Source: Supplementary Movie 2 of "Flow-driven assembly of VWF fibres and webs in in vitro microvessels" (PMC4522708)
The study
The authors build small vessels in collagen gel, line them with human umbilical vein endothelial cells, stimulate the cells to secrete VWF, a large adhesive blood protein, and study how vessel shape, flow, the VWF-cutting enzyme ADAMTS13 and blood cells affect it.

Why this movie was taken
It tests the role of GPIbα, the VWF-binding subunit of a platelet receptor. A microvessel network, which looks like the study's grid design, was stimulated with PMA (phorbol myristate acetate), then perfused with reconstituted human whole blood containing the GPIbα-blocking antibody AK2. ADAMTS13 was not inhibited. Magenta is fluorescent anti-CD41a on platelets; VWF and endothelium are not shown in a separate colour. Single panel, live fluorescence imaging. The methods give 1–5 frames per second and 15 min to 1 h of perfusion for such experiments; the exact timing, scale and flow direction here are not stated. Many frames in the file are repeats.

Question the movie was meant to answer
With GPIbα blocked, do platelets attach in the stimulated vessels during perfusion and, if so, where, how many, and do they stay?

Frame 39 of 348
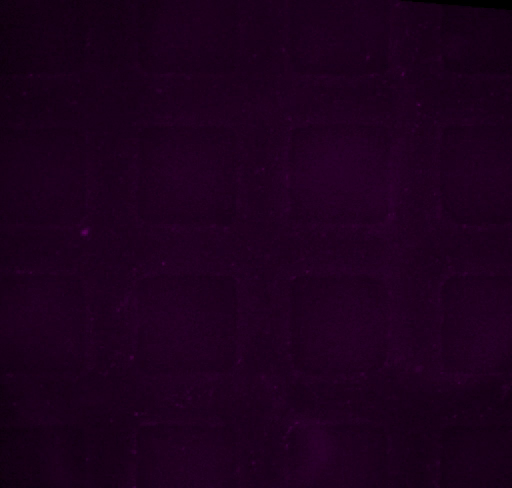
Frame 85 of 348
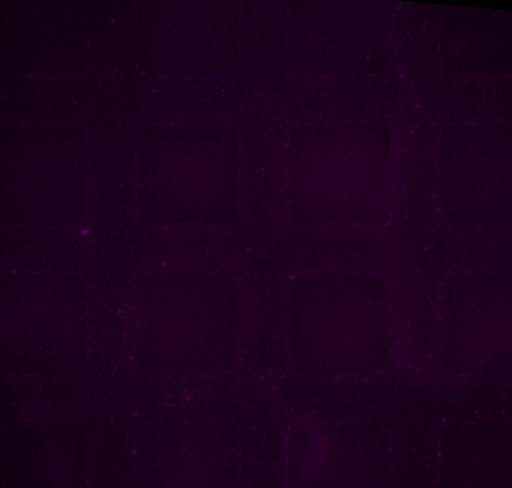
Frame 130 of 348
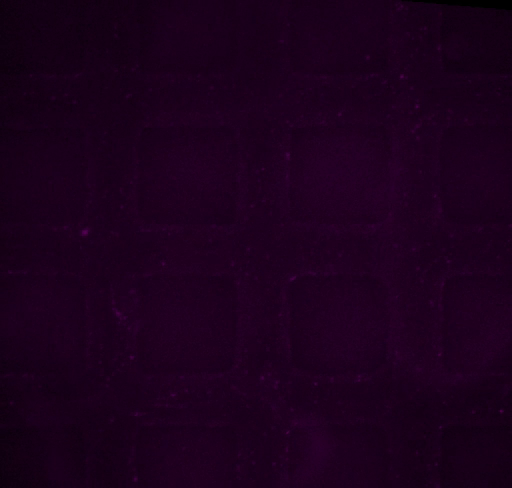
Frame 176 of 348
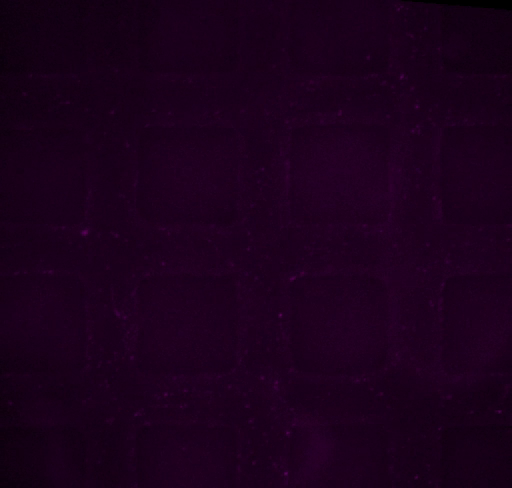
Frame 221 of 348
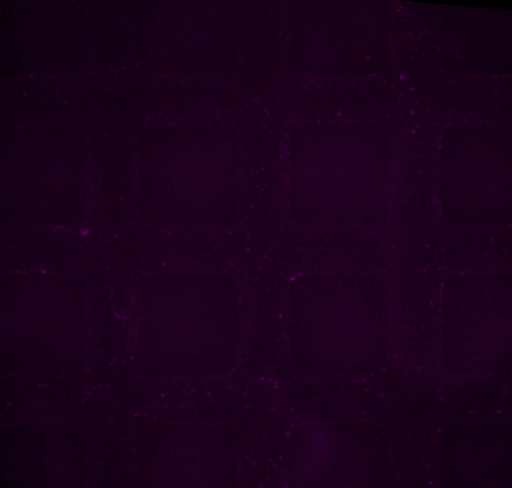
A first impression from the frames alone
Platelets creep along the wall in a shared direction although GPIbα is blocked. Seen: the notes tracked 95 long-lasting spots that moved appreciably, nearly all down the long channels or toward the far-left side in the cross channels, while the vessel stayed still. Known: translocation on VWF is normally supported by GPIbα bonds. Inference: either AK2 leaves enough GPIbα free for slow translocation, or reversible αIIbβ3 bonds, a sliding VWF fibre or moving endothelial membrane carries the platelets. The movie cannot tell these apart, but the motion probes how complete the block is.

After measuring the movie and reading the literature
Stuck platelets creep downstream, with or without blockade
Many platelets that stick to the vessel wall despite an antibody against their main VWF receptor creep slowly downstream, but similar creep is seen in two movies where the receptor was left free, so the motion alone does not show how complete the block is.

With GPIbα blocked, some platelets still settle on the vessel wall, and many do not stay where they land. Of 291 spots followed for at least 20 distinct images, 121 shifted by more than 3 px and 119 of these went downstream, while 117 barely moved. Fast passing spots, which report the blood flow, went the same two ways in 15 of 15 cases. Pillar edges moved by 0.2 px at most, shuffled frames gave only 7-8% movers, and among well-isolated spots 102 of 102 movers went downstream. The first reader's observation stands, narrowed to under half of the long-lived spots.

Its meaning is narrower. Creep specific to incomplete blockade should be absent or clearly different where GPIbα is free. In Movie 1, 279 of 706 long tracks moved, 263 downstream; in Movie 3, 217 of 520, 203 downstream; and with both antibodies, Movie 4, 172 of 496, 169 downstream. Isolated dim spots behave alike: 78 of 197, 78 of 182 and 50 of 175, against 41 of 124 in Movie 2. Creep alone therefore cannot grade the block. This does not show that the mechanism is the same, because each condition is one movie, and residual GPIbα would also make them look alike. Speeds differ a little (0.15 against 0.08-0.11 px per image), but scale and frame interval are unstated and I draw nothing from that.

What carries the platelets is untested: VWF was not imaged, flow was not paused, and no second blocker was used. Close neighbours in one lane are uncoupled in Movie 2 (-0.04, 95% -0.23 to 0.39, n=11) and in Movies 1 and 3, and only weakly coupled in Movie 4 (0.16, 0.07 to 0.45, n=29). That fits individual slipping more than long strands sliding whole, with small numbers. In Movie 5, where VWF was antibody-labelled, creep was present early (32 of 116) and scarce late (19 of 361), with mixed directions and a shifting field; I treat it as inconclusive. Slip of local VWF attachments is my best guess, at about one in three, with residual GPIbα close behind.

The paper reports that AK2 almost abolished adhesion and shows fixed coverage and total brightness, not creep. Stop-start translocation on VWF is well known; in a recent mouse study GPIb blockade abolished adhesion to VWF. This is a real, unreported detail and a new case of a known kind. The deciding test is tracking with VWF labelled, αIIbβ3 also blocked and flow paused.

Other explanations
Residual GPIbα translocation from incomplete block (about 30%): for, it is the known cause of stop-start motion, movers look independent and some step. It would also explain the resemblance to GPIbα-free movies. Against, AK2 at 60 µg/ml and adhesion cut to about 2% coverage. Not excluded; block completeness was not measured.
αIIbβ3, P-selectin or other bonds, or membrane tethers (about 25%): for, PMA-stimulated endothelium; αIIb-rich tethers form on VWF under flow. Against, citrated blood weakens calcium-dependent bonds (established knowledge); GPIb blockade abolished adhesion and tethers on VWF in that mouse study. Untested here.
Leukocyte-borne platelets (about 5%): buffy coat is present and Fig. 7 shows leukocytes on VWF in another condition; no leukocyte channel in Movie 2.
Moving endothelial membrane or gel (about 3%): against, still spots near some movers (24% within 15 px), stable pillar edges; endothelium not imaged.
Drift, repeated frames or mislinking (about 2%): against, drift <=0.2 px and shuffled controls.

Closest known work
PMC4503960 (opened, passages) is nearest: human platelets translocate stop-start on immobilised VWF through GPIbα; a coated plate at 1,500/s without a block, here stimulated endothelium with AK2. PMC13385270 (opened, passages): GPIb blockade abolished platelet adhesion and tethers on VWF in mouse blood; here some platelets attach and creep. PMC4522708 (source, opened): same movie, adhesion reported and creep not. PMC7197795 (opened, passages): VWF strings on HUVEC marked by GPIbα beads, string loss measured, not platelet creep. PMC4788635 and PMC5567343 (abstract openings only): translocation on adsorbed A1; VWF elongation in flow. Work on local elongation of endothelial VWF strings is recalled but was not found, so only a lead. What is left as new is the count of downstream creep among the few platelets that attach under AK2, and that it resembles the unblocked movies; no openly available report of this was found in 10 searches.

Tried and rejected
Global drift; mislinking by shuffled frames; crowding, by isolated and dim spots; a global pressure pulse (at most 12% of tracks jump in one frame). Inconclusive: strand sliding by pair coupling, stretching (8/11 downstream members faster at <12 px, no trend farther out) and slowing (54% slower later); Movie 5 as a negative control. In the looser first pass Movie 4's coupling was higher (0.32) than on the stricter set (0.16), so I rely on the smaller value. First pair script failed.

